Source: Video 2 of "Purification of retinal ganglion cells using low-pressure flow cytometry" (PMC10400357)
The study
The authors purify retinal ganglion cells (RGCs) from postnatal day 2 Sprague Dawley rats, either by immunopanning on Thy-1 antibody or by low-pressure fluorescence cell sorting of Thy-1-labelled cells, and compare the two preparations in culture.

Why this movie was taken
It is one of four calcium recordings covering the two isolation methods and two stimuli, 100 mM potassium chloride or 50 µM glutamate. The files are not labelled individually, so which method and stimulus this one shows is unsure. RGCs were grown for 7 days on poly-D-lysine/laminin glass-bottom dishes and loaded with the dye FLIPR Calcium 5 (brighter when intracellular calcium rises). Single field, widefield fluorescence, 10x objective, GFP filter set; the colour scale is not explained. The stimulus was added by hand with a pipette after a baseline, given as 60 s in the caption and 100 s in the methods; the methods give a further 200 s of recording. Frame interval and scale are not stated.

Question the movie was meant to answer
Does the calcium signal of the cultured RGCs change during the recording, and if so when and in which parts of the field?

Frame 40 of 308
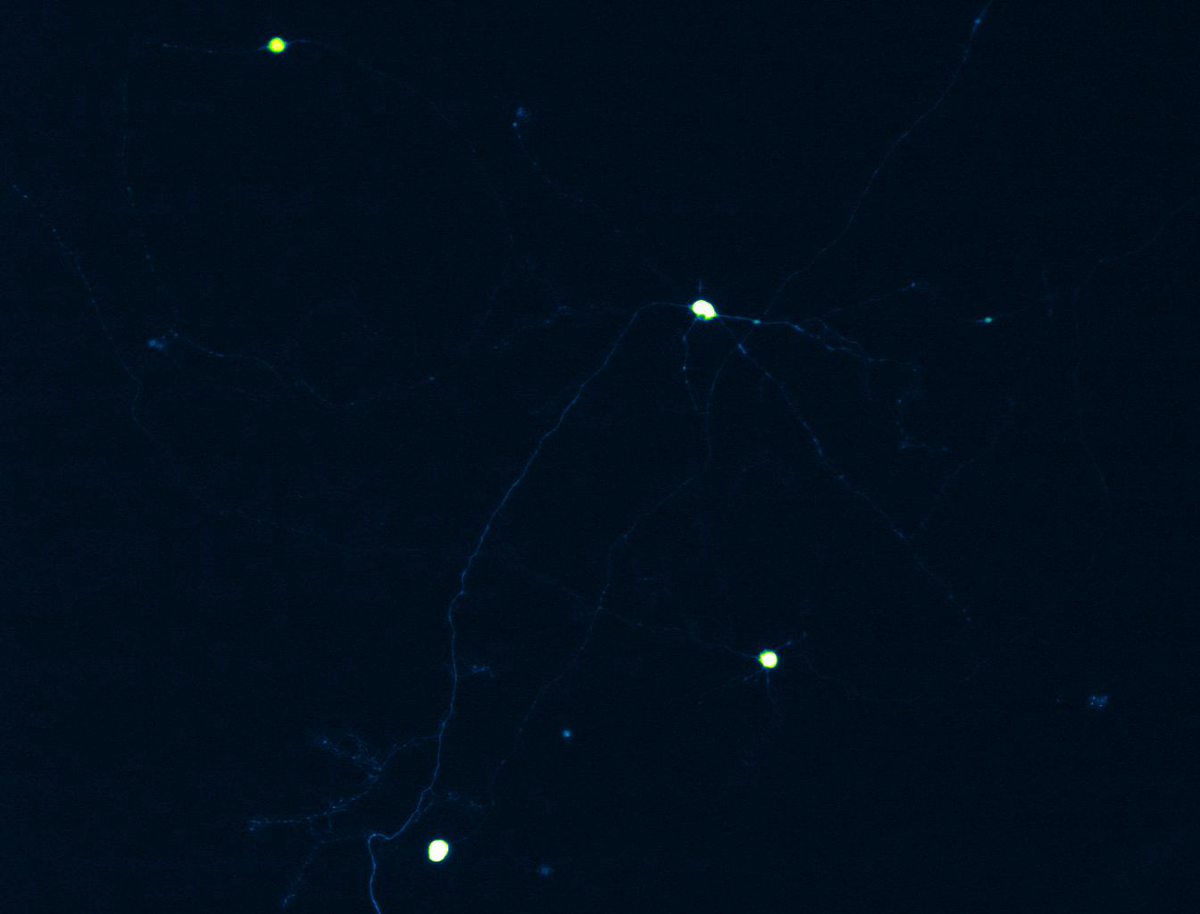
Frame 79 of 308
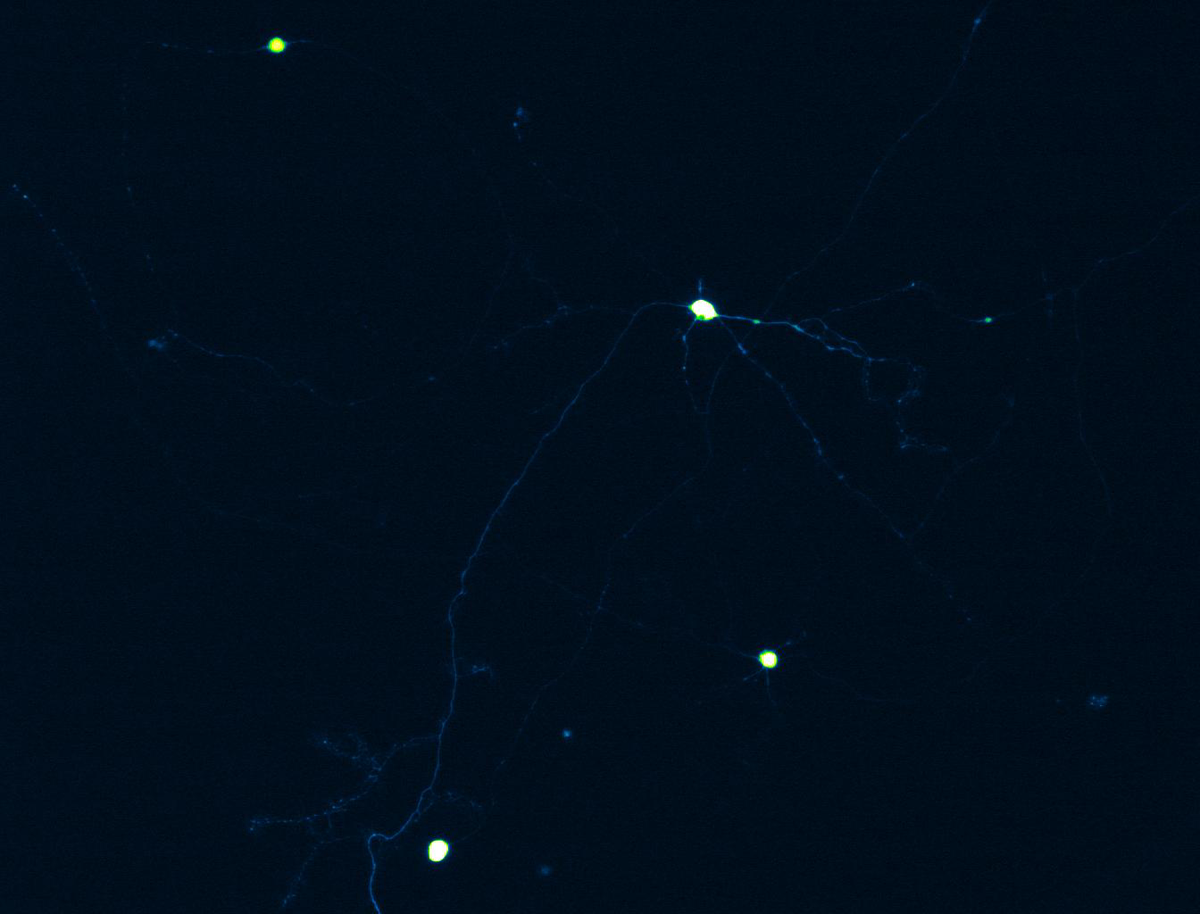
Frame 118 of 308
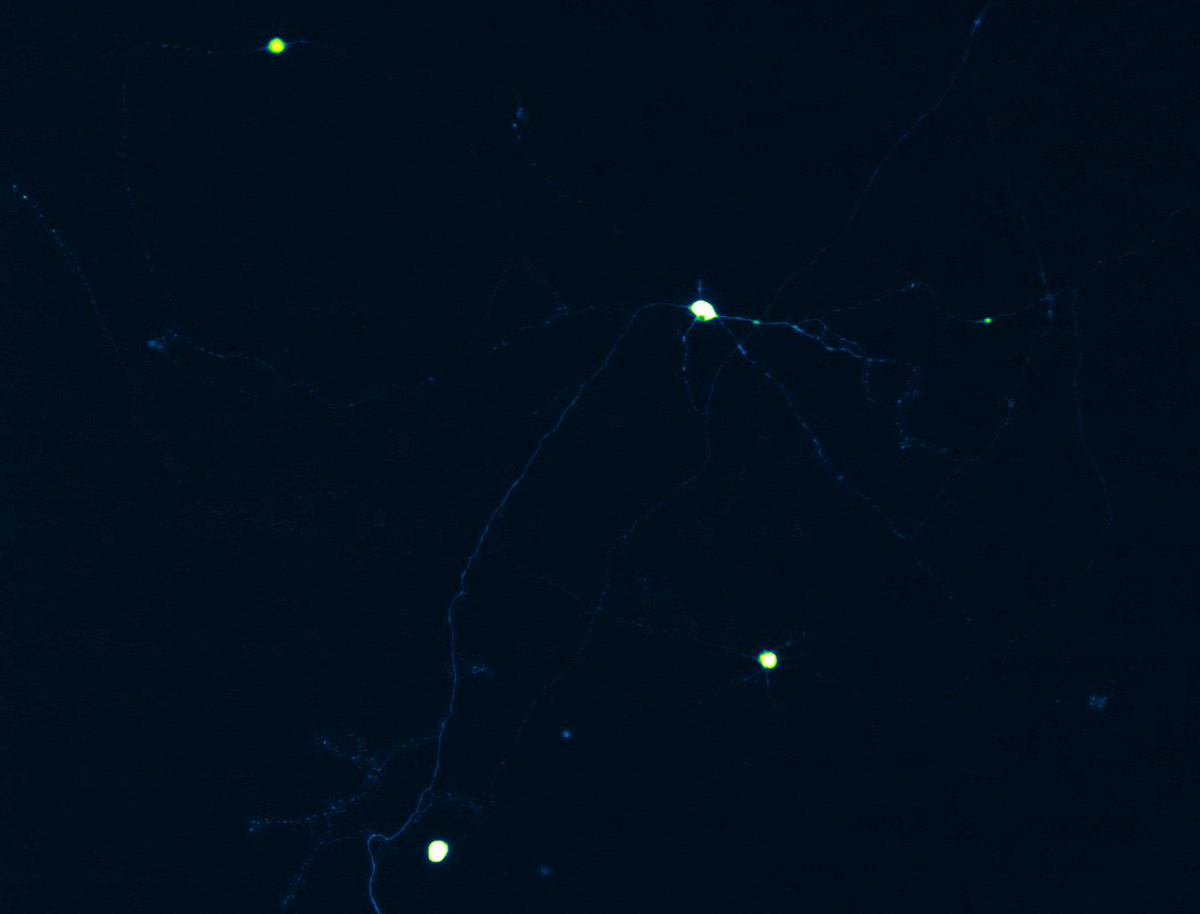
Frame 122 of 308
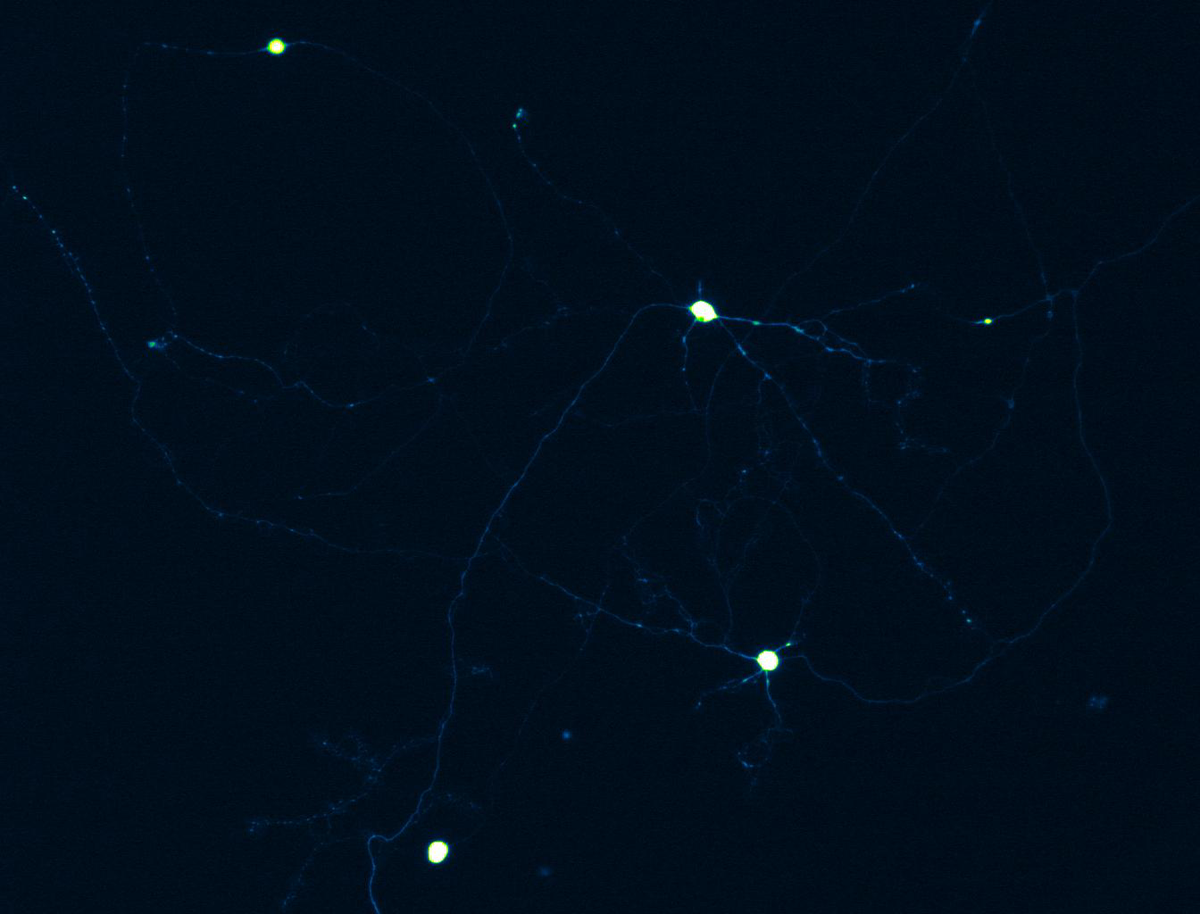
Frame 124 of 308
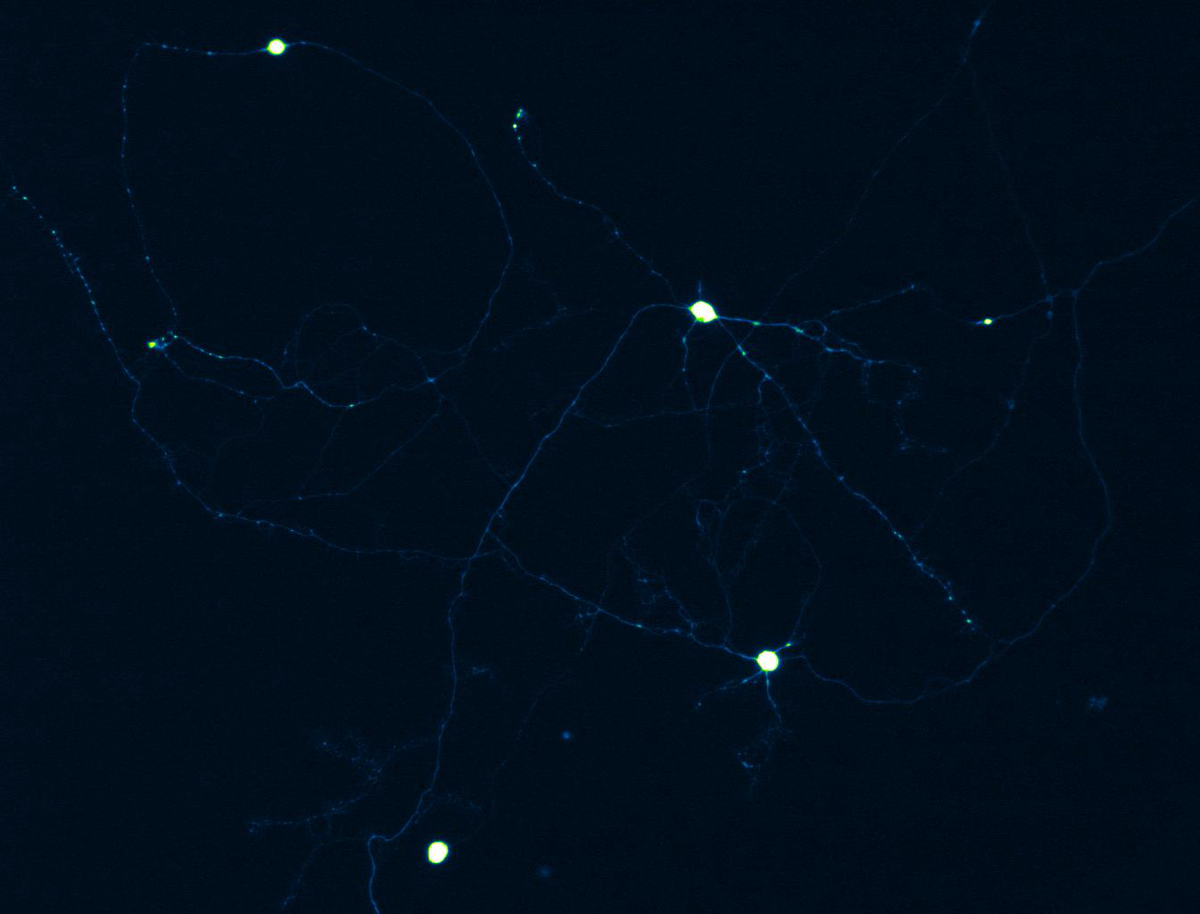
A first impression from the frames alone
Spontaneous calcium plateau in one neuron, long-lasting and preceded by a smaller transient in the same cell. Seen: the central neuron fires a brief transient at frames 6 to 13 that decays within about 15 frames. From frame 42 it makes a larger rise that stays mostly up for over 70 frames, with no comparable event in the other somata. Inference: the same cell shows two modes, an event that is cleared and one that latches. A latched state could come from persistent sodium or L-type calcium current, a depolarised up-state, sustained firing, autaptic excitation, or early failure of calcium clearance. Purified ganglion cells lack the amacrine drive behind retinal waves, so the source is probably intrinsic or a sparse synapse. Early injury is an alternative, although the neurites stay intact to the end.

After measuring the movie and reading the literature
One resting nerve cell stays calcium-high for long
Before any stimulus was added, 1 of 18 cultured retinal ganglion cells gave a small calcium rise that cleared and then a rise about twice as large, through its cell body, dendrites and long process, that was still about two-thirds up in the dendrites when the stimulus arrived.

Does a purified retinal ganglion cell show long calcium events at rest? One does: 1 of 18 cell bodies across four movies held a rise of 10% or more for at least 25 frames before the stimulus. Seven of 18 rose that much; four fell back within 4-12 frames and two were cut off by the stimulus. The cause is untested: there is no voltage recording, blocker or dark control.

In the central neuron a first event rose at about frame 8 and was gone about 25 frames after its peak. A second began at frame 42 and was about twice as large in the unsaturated dendrites (dF/F 0.85 against 0.41; 1.50 against 0.75). Dendrites kept 60-69% of it at frames 110-117; the long process kept only 32-55%. The stimulus then ended the record, so no return was seen, and 'latched' overstates a slope of this size. Optical causes are excluded: neighbouring neurites stayed flat, drift was 0.2 px or less and background was constant. Both events light the same soma, arbor and long process.

The first reader missed that several neurites from other cells also step up and hold, here and in Videos 1 and 4. Held calcium in neurites is therefore not special to this cell; the whole-cell version is.

The favoured reading (about 55%) is continued firing or a depolarised plateau. The cell had cleared event 1, so the second most simply needs continued entry. Repeating the fluctuation test with disjoint regions, its compartments vary together during the shelf (r = 0.21, p < 0.001; controls 0.00; same cell after the stimulus 0.03 and -0.02). Against this, the west twig and long process do not share the fluctuation, so sustained axonal firing is not supported, and spikes cannot be resolved.

Rivals remain. Two of five other structures rise within 5 frames of event 2 (p = 0.08), so network drive is neither shown nor excluded. Imaging light acting on a melanopsin cell, store-dependent calcium and early injury are each about 10% or less.

The source paper does not report it: Figure 6 shows mean traces with a flat baseline. Spontaneous rises attributed to firing are already mentioned for isolated rat ganglion cells (PMC3146487), and rises lasting minutes are known in striatal neurons (PMC6927941). What is left as new is one cell with a cleared and a held event. It is a real but modest example, with one practical point: the baseline of such a cell may already be raised when the stimulus arrives. The test is a long unstimulated recording with patch clamp, tetrodotoxin, nifedipine, glutamate blockers and intermittent light.

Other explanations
1. Synaptic or network drive (about 14%). For: neurites elsewhere rise at frames 43 and 47; counting one onset per structure, 2 of 5 fall within 5 frames of event 2 (p = 0.08), or 3 of 10 counting all (p = 0.07; onsets were hand-listed). Suggestive, not significant. Against: the other 3 cell bodies in the field do not join.
2. Light-driven melanopsin cell (about 10%). Isolated rat melanopsin cells raise calcium in light through L-type channels (PMC3146487). Against: under apparently constant light calcium returned to baseline at frames 25-40 and rose again at 42. Shutter times are not given.
3. Slow store release, store-operated entry or weakened clearance (about 10%). Striatal neurons show spontaneous rises up to 300 s in tetrodotoxin (PMC6927941). For: one cell, slowly sloping shelf, and no correlated fluctuation in the long process. Against: fast near-simultaneous rise and correlated dendritic fluctuations.
4. Early injury, phototoxicity or dye leak (about 8%). For: bright cell, and its soma falls below its baseline after the stimulus (about 475 against 484-495). Against: arbor intact, dendrites respond again; debris and the bottom-left cell also dim, with a 2-3 px shift.
5. Focus, light, drift, scaling or splice (under 3%): flat neighbours, constant background, drift 0.2 px or less.

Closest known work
Nearest: PMC3146487 (opened): isolated immunopanned rat melanopsin ganglion cells, 1-2 days in culture, fura-2. It mentions non-evoked calcium elevations 'due to spontaneous action potential firing'. Same: spontaneous calcium rises in purified, isolated rat ganglion cells. Left as new: the pairing of a cleared and a held event in one cell, and its spread through the arbor, at 7 days, in 1 cell.
PMC11452489 (opened): cultured cortical neurons, calcium transients from plateau depolarisations. Differs: half-width about 0.36 s.
PMC6927941 (opened): striatal neurons, spontaneous rises up to 300 s in tetrodotoxin. Same duration class; differs in cell type and mechanism.
PMC2774513 (opened): retinal explants, wave-linked ganglion-cell transients. Differs: intact tissue.
PMC4552225 (opened): purified rat ganglion cells, glutamate-evoked calcium; no spontaneous plateau in the passages returned.
Passages, not whole papers, were read. PMC7177749, PMC10351036 and PMC3885580 were seen only as search results. Literature outside open PubMed Central was not reachable.

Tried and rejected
Dendritic block at about (880,512): the flat part continues a straight beaded process that rises only with the stimulus, so a crossing neurite of another cell is simpler.
First fluctuation test: some regions overlapped (north-east, right arbor, proximal and mid-diagonal boxes) and controls gave r = 0.09, p = 0.006-0.04. Replaced by disjoint regions; the result stood for dendrites but not for the west twig or long process. The 'NE axon' trace in checks is contaminated by the proximal dendrite and is not used.
Network coincidence at 43-47: p = 0.07-0.08, undecided.
Decline by bleaching alone: rejected; unresponsive neurites change by 4% or less.
Central soma falling after the stimulus as plateau collapse: not accepted; debris and bottom-left cell also dim and the field shifts.
Some neurite masks were chosen by temporal range or late rise, so their amplitudes are biased up.
A check failed on memory; rerun at half resolution.

